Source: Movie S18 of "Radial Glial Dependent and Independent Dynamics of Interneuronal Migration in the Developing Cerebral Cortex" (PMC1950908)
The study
The authors image living embryonic mouse forebrain, in slices and in utero, to follow how interneurons born in the ganglionic eminence move within the cerebral wall and how they behave around radial glia.

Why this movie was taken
It is part of the description of interneuron movement in the cortical plate. It shows a vibratome slice of embryonic day 16 cerebral cortex from Dlx5/6-cre-IRES-EGFP mice, in which only interneurons generated in the ganglionic eminence express EGFP (green). Radial glia are not shown in this movie. Single panel, confocal time-lapse started soon after slicing. The printed compass gives directions: pia up, VS (ventricular surface) down, GE (ganglionic eminence) left, CX (cortex) right. A yellow asterisk marks one interneuron of interest. The movie covers 14.0 h in 62 frames (about 14 min apart if evenly spaced; the interval is not stated for this movie). No scale bar or clock is printed.

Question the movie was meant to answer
In which directions do interneurons in and around the cortical plate move over time, and what path does the marked cell take?

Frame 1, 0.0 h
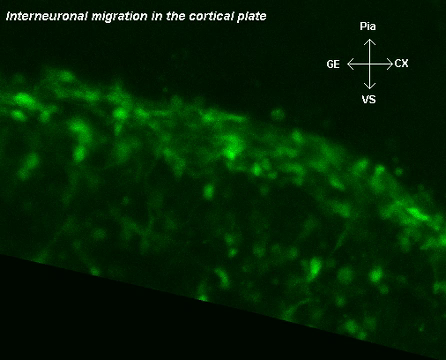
The cortical wall at embryonic day 16 is receiving its inhibitory neurons from outside. Interneurons born in the ganglionic eminence express EGFP through the Dlx5/6 enhancer, while the locally born excitatory neurons and the radial glia are unlabelled and fill the dark spaces between them. In other studies, these interneurons enter the cortex in tangential streams, through the marginal zone and through deeper layers, then leave the streams to settle in the cortical plate. Each cell extends a branching leading process, and the nucleus follows in jumps, so turning usually means choosing or growing a new branch. The experiment asks which directions cells take once they are in and around the plate.

At the start, labelled interneurons crowd into a band beneath the pia, most likely the marginal zone, where many somata and processes lie parallel to the surface, as expected of a tangential stream. Below it, in what is probably the cortical plate, cells are sparser and more varied: toward the ganglionic eminence a few are elongated obliquely or nearly radially, and thin processes run between pia and ventricle. This suggests movement between layers, but shape alone cannot show whether a cell is heading inward or outward. The marked cell is not yet indicated.

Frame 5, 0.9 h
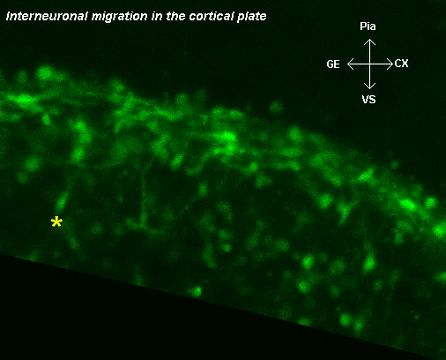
Interneurons in the cortical plate are now moving radially, and the marked cell is heading toward the pia. A thin oblique process already reached pialward before its soma was distinct; by 0.9 h an elongated soma lies along that path, after a large advance within about one frame interval. This fits saltatory migration, in which the leading process goes first and the nucleus is then moved into it, probably by microtubule and actomyosin forces that this reporter cannot show.

Other cells behave similarly. Deep in the plate toward the cortex, an oblique process is followed by a soma that moves pialward and rounds up by 0.7 h, while a nearby rounded cell sends a process toward the pia. Just beneath the marginal zone, another cell loses its ventricle-directed process and forms a pialward fork, perhaps sampling alternative routes. A long radial process closer to the ganglionic eminence becomes distinct, with side branches at its deep end, but its direction of travel remains unclear.

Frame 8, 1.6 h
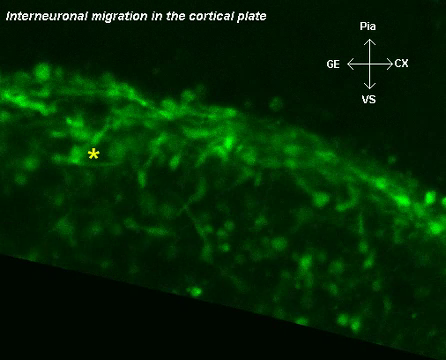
The marked interneuron continues pialward but bends toward the cortex as it nears the superficial band. Its soma reaches the deep edge of a cell cluster by 1.1 h. At 1.4 h an oblique process leads from there toward the pia and cortex, and by 1.6 h the soma lies within it. The process thus sets the new heading before the nucleus follows, though crowding at the cluster makes the exact turn hard to see.

The long radial process, which lies on the cortex side of the marked cell, now reveals its direction: a soma appears along it at 1.1 h and shifts pialward by 1.4 h, then its trailing process fades as the soma pauses. The supposed side branches at its deep end stay behind, so they more likely belong to a separate, tangentially oriented cell.

Deeper in the plate, another interneuron lengthens a pialward process while its soma barely moves. Beneath the marginal zone, the forked cell now shows one curved process, suggesting that it has withdrawn a branch.

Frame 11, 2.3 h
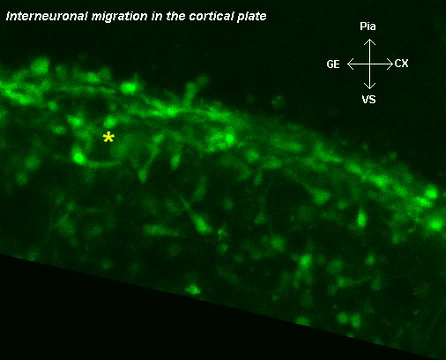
The marked interneuron has reached the deep edge of the superficial band and is slowing there. Its elongated soma advances pialward and toward the cortex until 2.1 h, shortens into a compact body, then barely moves. At 1.8 h its leading process already ran into the band, so it may be joining the tangential stream, but that turn is not yet visible.

Deeper in the plate, the lead-then-follow cycle is clearer. Toward the cortex, a soma at the base of a thin radial process jumps pialward along it between 1.8 and 2.1 h, then pauses. In mid-plate, another soma moves up its oblique process, pialward and slightly toward the ganglionic eminence, in the same interval. The long radial cell near the marked one stays put, so pauses differ between cells.

In the cluster the marked cell left, a neighbour loses its ganglionic-eminence-side process while its cortex-directed one thickens, probably repolarising for tangential movement; its soma has not followed.

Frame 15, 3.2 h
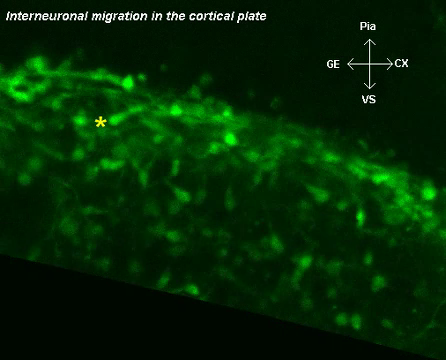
The marked interneuron has paused at the deep edge of the superficial band while committing its leading process to a more tangential course. Its soma barely moves, but from 2.8 h a process toward the cortex and slightly pialward becomes distinct, and by 3.2 h it is a thick, continuous shaft reaching into the band. This strengthens the idea that the cell is joining the tangential stream, though its nucleus has yet to follow.

The neighbour it left behind completes that sequence: its soma enters the cortex-directed process between 2.3 and 2.8 h, then shortens and slows, confirming tangential movement below the band. Mid-plate, the oblique cell extends its process further by 2.5 h, then its soma jumps pialward and toward the ganglionic eminence by 2.8 h. Neighbours thus take different headings, suggesting no single cue dictates direction.

A nearly stationary cell between them now shows a pialward fork as a second branch becomes clear by 2.8 h, probably sampling two routes; neither has been chosen.

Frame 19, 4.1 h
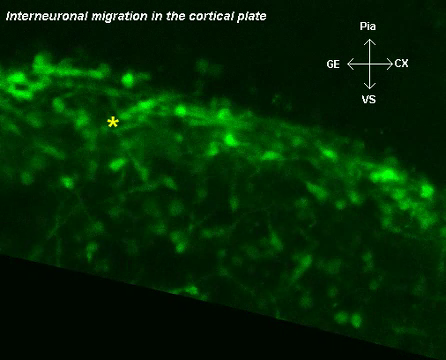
The marked interneuron resumes its advance, and its cell body now follows the leading process into the superficial band. The rear stays thick through 3.9 h, then thins by 4.1 h as the brightest swelling, probably the soma, lies farther along the shaft toward the pia and cortex. This supports entry into the tangential stream, though overlapping cells hide the nucleus's exact position.

The forked neighbour has resolved its choice: the branch on the ganglionic-eminence side persists while the other disappears by 4.1 h. The soma has barely moved, so branch selection comes before translocation here.

The mid-plate oblique cell advances pialward and toward the ganglionic eminence. From 3.9 h a process from its front runs nearly tangentially toward the eminence, dipping ventricleward; if it belongs to this cell, it is turning away from the pia.

Deeper, near the eminence, a faint process visible at 3.4 h receives a soma by 3.7 h, leaving a thin trailing process on its ventricular side: another nuclear jump.

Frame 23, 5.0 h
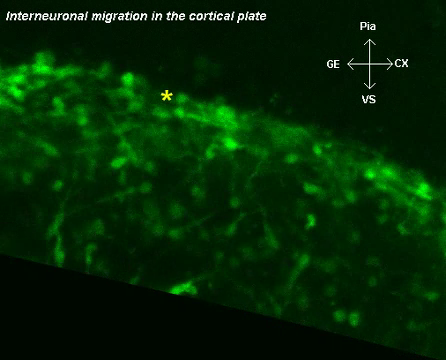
The marked interneuron has joined the superficial band and is travelling tangentially toward the cortex. Its elongated soma shifts along the band in most frames from 4.1 to 4.8 h, climbing only slightly toward the pia, then looks compact at the band's outer edge by 5.0 h. This completes a radial ascent followed by a tangential turn, although neighbouring cells overlap it. Whether it will stay in the stream is still open.

The forked cell now acts on its choice: its soma jumps pialward along the retained branch, toward the ganglionic eminence, by 4.4 h, then creeps. Branch selection thus predicted nuclear translocation.

The mid-plate cell's soma enters its nearly tangential process by 4.4 h, supporting the suspected turn back toward the eminence. Its process then remains extended while the soma pauses.

Near the eminence, a rounded soma drifts eminence-ward from 4.6 h. Below it, a radial process thickens and an elongated body appears at its deep end, probably another cell ascending.

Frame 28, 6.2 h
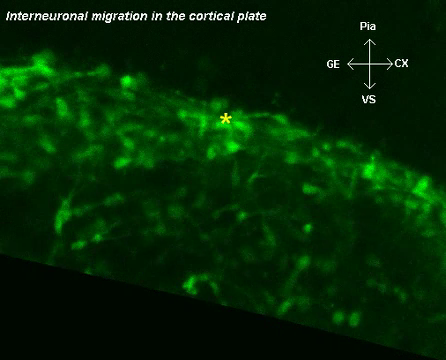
The marked interneuron keeps travelling tangentially toward the cortex, with its largest advance early on: its body stretches along the band's outer edge at 5.3 h, then lies compact and farther along by 5.5 h. Smaller steps follow, with little progress after 6.0 h. Tangential travel therefore looks saltatory too, although crowding means its later position rests mainly on the asterisk. A thin process now runs cortexward ahead of it but may be a neighbour's.

Behind it, a second interneuron enters the band radially. At 5.3 h its soma hangs below on a thin pialward process; it climbs from 5.7 h, leaving only a short stub beneath the band by 6.2 h.

The mid-plate cell confirms its turn: its soma moves eminence-ward and slightly ventricleward, mostly between 5.3 and 5.7 h. Near the eminence, the suspected deep cell does ascend, drawing up its rear. From near its deep end, another cell sends an oblique process toward cortex and pia, and its swelling follows by 6.2 h. Opposing headings thus coexist among close neighbours.

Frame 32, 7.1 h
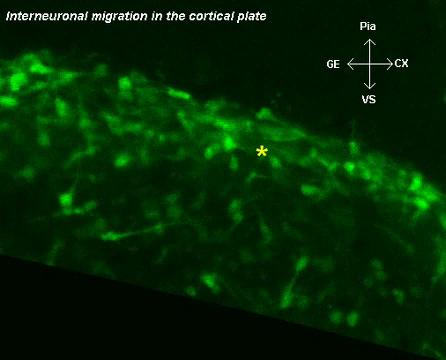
The marked interneuron is now leaving the superficial band, so its tangential run was temporary. The asterisk moves mainly cortexward until 6.7 h, then drops ventricleward, fastest after 6.9 h, to the band's deep edge. At 6.7 h a faint process descends obliquely toward the cortex, and by 7.1 h a small soma lies near its lower end. This suggests a new ventricle-directed leading process, although crowding means the cell's identity rests on the asterisk.

Deep in the plate, a nucleus follows a bent route: the soma at one end of a curved process passes through the arch by 6.7 h and ends on its cortex side. Near the eminence, the radial cell draws up its rear and rounds pialward by 6.9 h, while the mid-plate cell continues eminence-ward close beneath it. The oblique neighbour there advances cortexward, its soma entering the process by 6.9 h; the swelling near its tip was already present, so may be another cell.

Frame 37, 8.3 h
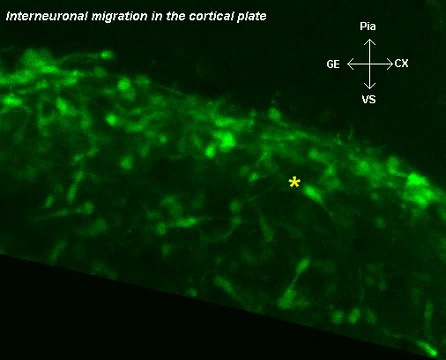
The marked interneuron has left the superficial band and is descending obliquely toward ventricle and cortex, so its path is now ascent, tangential run and inward turn. Its small soma moves stepwise until 7.8 h. By 8.0 h an elongated soma with a process pointing ventricle- and cortexward lies just beyond, then barely advances. A stationary neighbour already occupied that spot, so whose process this is remains uncertain.

The band carries traffic both ways. One cell rounds up, slides eminence-ward until 7.8 h and pauses near another soma, with a thin process left on its cortex side. Closer to the eminence, a process arches cortexward along the pial edge by 7.6 h, and a swelling, probably the soma, lies far along it by 8.3 h.

Deeper, the oblique cell reaches the earlier swelling by 7.8 h. By 8.3 h a bright soma has jumped cortexward while a dimmer, rounded one stays behind, confirming two cells, though which one jumped is unclear. Near the eminence, the radial cell resumes its climb, its soma entering a pialward process by 8.3 h.

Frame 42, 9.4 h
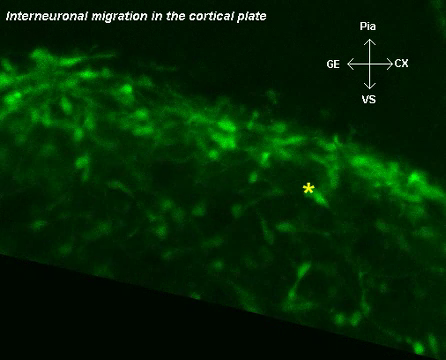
The marked interneuron has almost stalled in the upper plate. Its soma advances slightly toward ventricle and cortex until 8.7 h, then stays put while its thin leading process becomes shorter or leaves the focal plane, so it may be pausing to repolarise.

Deeper, the bright interneuron that had jumped cortexward makes a sustained tangential run, advancing at nearly every step past stationary neighbours, with a cortexward process by 9.4 h. The mid-plate cell goes the opposite way, its soma following its process toward the eminence and ventricle, so tangential traffic within the plate remains bidirectional.

The radial cell near the eminence climbs slowly and pauses below a pialward fork at 9.0–9.2 h. Its soma then jumps to the branch point by 9.4 h, leaving a short trailing process, though one branch may be a neighbour's.

At the pial edge, the swelling I took for a cortexward-moving soma shifts back toward the eminence by 9.2 h, leaving a thin cortexward process; either the cell reversed or that swelling was a process tip.

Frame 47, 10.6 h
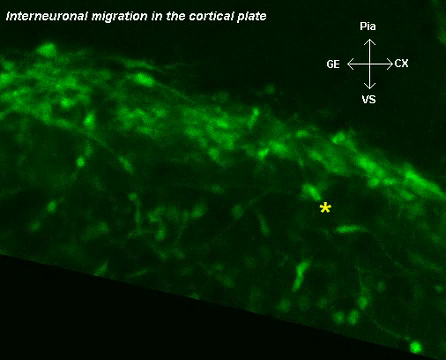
The marked interneuron is probably repolarising in the upper plate. Its soma makes no net inward progress, while from about 10.1 h a thin process grows from its side facing the pia and eminence, reaching the deep edge of the band by 10.3 h and still present at 10.6 h. The asterisk, which had followed the cell's rear, moves round to its ventricular side, as expected if front and rear have swapped. Other work on migrating interneurons shows that a new process can grow from the soma region while the old one retracts, reversing polarity (PMC10695954). A neighbour overlaps this cell, so ownership of the process is probable rather than certain. Other cells keep moving, so the pause is not slice-wide: just beneath, the bright tangential cell continues cortexward at each step.

Nearer the eminence, another interneuron is probably ascending. A thin oblique process links a faint body in the plate to the band, clear along most of its length by 10.3 h; by 10.6 h that body is gone and a bright soma lies partway up, as in a nuclear jump toward the pia and eminence. Below it, a cell creeps inward as its ventricle-directed process thickens. The radial cell nearby has stopped and rounded up.

At the pial edge, the apparent reversal now looks like two overlapping cells: they separate by 9.9 h, and one runs cortexward while the other stays. Just below, another soma also moves cortexward in jumps.

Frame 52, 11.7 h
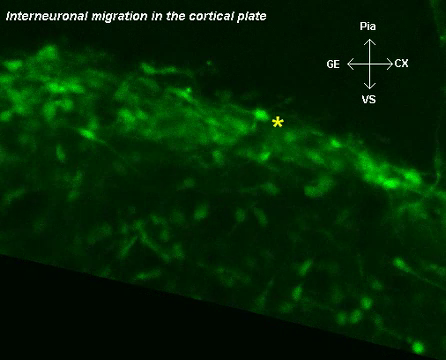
The marked interneuron ends its pause by climbing back into the superficial band and turning toward the eminence. Its new pialward process is still present at 10.8 h; by 11.0 h the bright soma and the process are gone from the plate, and a bright soma lies within the band along that heading, about four soma lengths away. By 11.2 h a body stretches eminence-ward along the outer edge, and it is compact and farther along by 11.7 h. The reversal thus followed the lead-then-follow sequence, and the earlier stall looks like repolarisation. Dimmer cells left at the old site show that several had overlapped there, so which of them is the marked cell still rests on the asterisk.

The bright tangential cell turns inward with clearer evidence: from 10.8 h its leading process bends ventricle- and cortexward and lengthens, and its soma follows stepwise from 11.2 h.

Nearer the eminence, the ascending soma shifts pialward at each step until 11.5 h, while another body at the band's deep edge moves inward along the same line. By 11.7 h they have merged into one compact body with a thin process pointing inward, so their later identities are uncertain; a single cell drawing in a swollen process tip is a less likely reading. At the pial edge, another soma continues cortexward.

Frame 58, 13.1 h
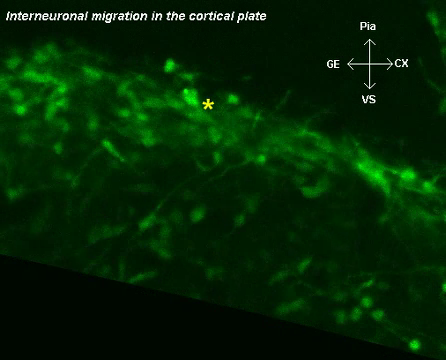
The marked interneuron continues its reversed tangential run along the outer edge of the superficial band. The asterisk and adjacent body move rapidly toward the eminence between 11.9 and 12.4 h, then slow, and by 13.1 h a broad, bright body occupies the destination. A stationary neighbour was already there, so the broadening probably reflects overlap, and identity still rests on the asterisk.

Deeper, the long oblique cell shows the lead-then-follow sequence: a thin process becomes distinct by 12.6–12.9 h, reaching pialward and cortexward to the band, and its soma creeps along it. A rounded cell at the upper end stays still, though part of the process could be its own.

At the band's deep edge, where two bodies had met, one soma now moves inward: it jumps ventricle- and cortexward by 12.2 h, pauses while its leading process thickens, then elongates into it by 13.1 h. It is probably the body that was already moving inward from the band, though the merger prevents certainty. The formerly tangential bright cell also keeps moving inward and cortexward, reaching the edge of view by 12.9 h, so opposing headings persist.

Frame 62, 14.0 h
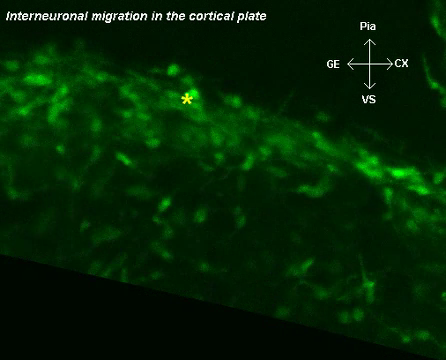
The marked interneuron ends the movie paused at the outer edge of the superficial band. The asterisk shifts onto the bright compact body by 13.5 h, but that body barely moves, so the shift is not a new eminence-ward step. If the tracking holds, its path was ascent, cortexward run, inward descent, then return and tangential reversal.

Around it, migration stays saltatory and multidirectional. The long oblique cell finally commits: its soma jumps pialward and cortexward between 13.3 and 13.5 h, rounds up and pauses while its trailing process shortens. At the process's upper end, the still neighbour elongates and slides eminence-ward and slightly inward by 13.8 h, supporting the suspicion that part of that process was its own.

The cell leaving the band creeps further inward and cortexward. Deep in the plate toward the cortex, a pialward process appears by 13.8 h, with a soma at its base that has probably risen from the nearby cluster. Inward and outward movement thus persist to the end.

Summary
Interneurons from the ganglionic eminence, labelled by Dlx5/6-driven EGFP, form a dense tangential stream beneath the pia, probably in the marginal zone, and a sparser population in the cortical plate. They exchange between the two throughout the 14 h. Movement is saltatory: a leading process extends or a branch is chosen, the soma jumps into it, and then the cell pauses. The marked cell was ascending by 0.9 h, entered the superficial band by about 4–5 h, travelled tangentially toward the cortex until 6.7 h, then descended into the upper plate and stalled from about 8.7 to 10.8 h. During the stall its inward process shortened and a pialward process grew from about 10.1 h; by 11.0 h the soma was back in the band, moving toward the eminence until about 12.4 h, and the cell ended paused. Meanwhile neighbours climbed, descended and travelled tangentially both ways. The motors, guidance cues and radial glia were not visible, so the forces and substrates behind these choices remain inferred.

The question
Interneurons moved in all four directions: pialward (0.7–2.8 h, and again at 10.6–11.5 h), ventricleward (11.2–14.0 h), cortexward (8.3–10.6 h) and eminence-ward (5.3–9.4 h). The movie answers this part clearly, because individual somata can be followed along their own processes. The marked cell's path is answered partly. Its ascent, tangential entry and cortexward run (0.9–6.2 h) are well supported, and its inward turn (6.7–8.3 h) reasonably so. The return to the band (10.8–11.0 h) is supported by a thin process that joined the stalled soma to the band beforehand, but cells overlapped from 8.0 h, so whether the one that returned is the original marked cell rests on the asterisk, as does the end of the eminence-ward run. The frames at 3.2, 6.2, 10.6 and 14.0 h outline the route.

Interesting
1. Branch choice preceded nuclear movement. A forked cell lost one branch by 4.1 h and its soma entered the other by 4.4 h. Stabilising one branch may therefore set direction. I am fairly sure of the sequence in this cell, but not of its cause. Faster imaging with centrosome and microtubule markers, plus local branch ablation, would test it.

2. Two rounded cells deep in the plate toward the cortex stayed side by side from at least 3.2 to 14.0 h while others moved nearby. They may have stopped migrating, or been damaged by slicing. Their immobility is fairly clear, its meaning uncertain. Viability dyes, longer imaging and later staining for KCC2, linked elsewhere to migration arrest, could separate these.

3. The stalled cell reversed by exchanging processes. Its inward process shortened by 9.2 h, a pialward one appeared at 10.1–10.3 h, and the soma had followed by 11.0 h. Pauses may therefore be repolarisation periods; other work describes reversal by a new process growing from the soma region while the old one retracts (PMC10695954). I am fairly confident of the new process and the jump, less so that a single cell made both changes. Sparse labelling with three-dimensional tracking and a centrosome marker would test whether stalls predict turns.

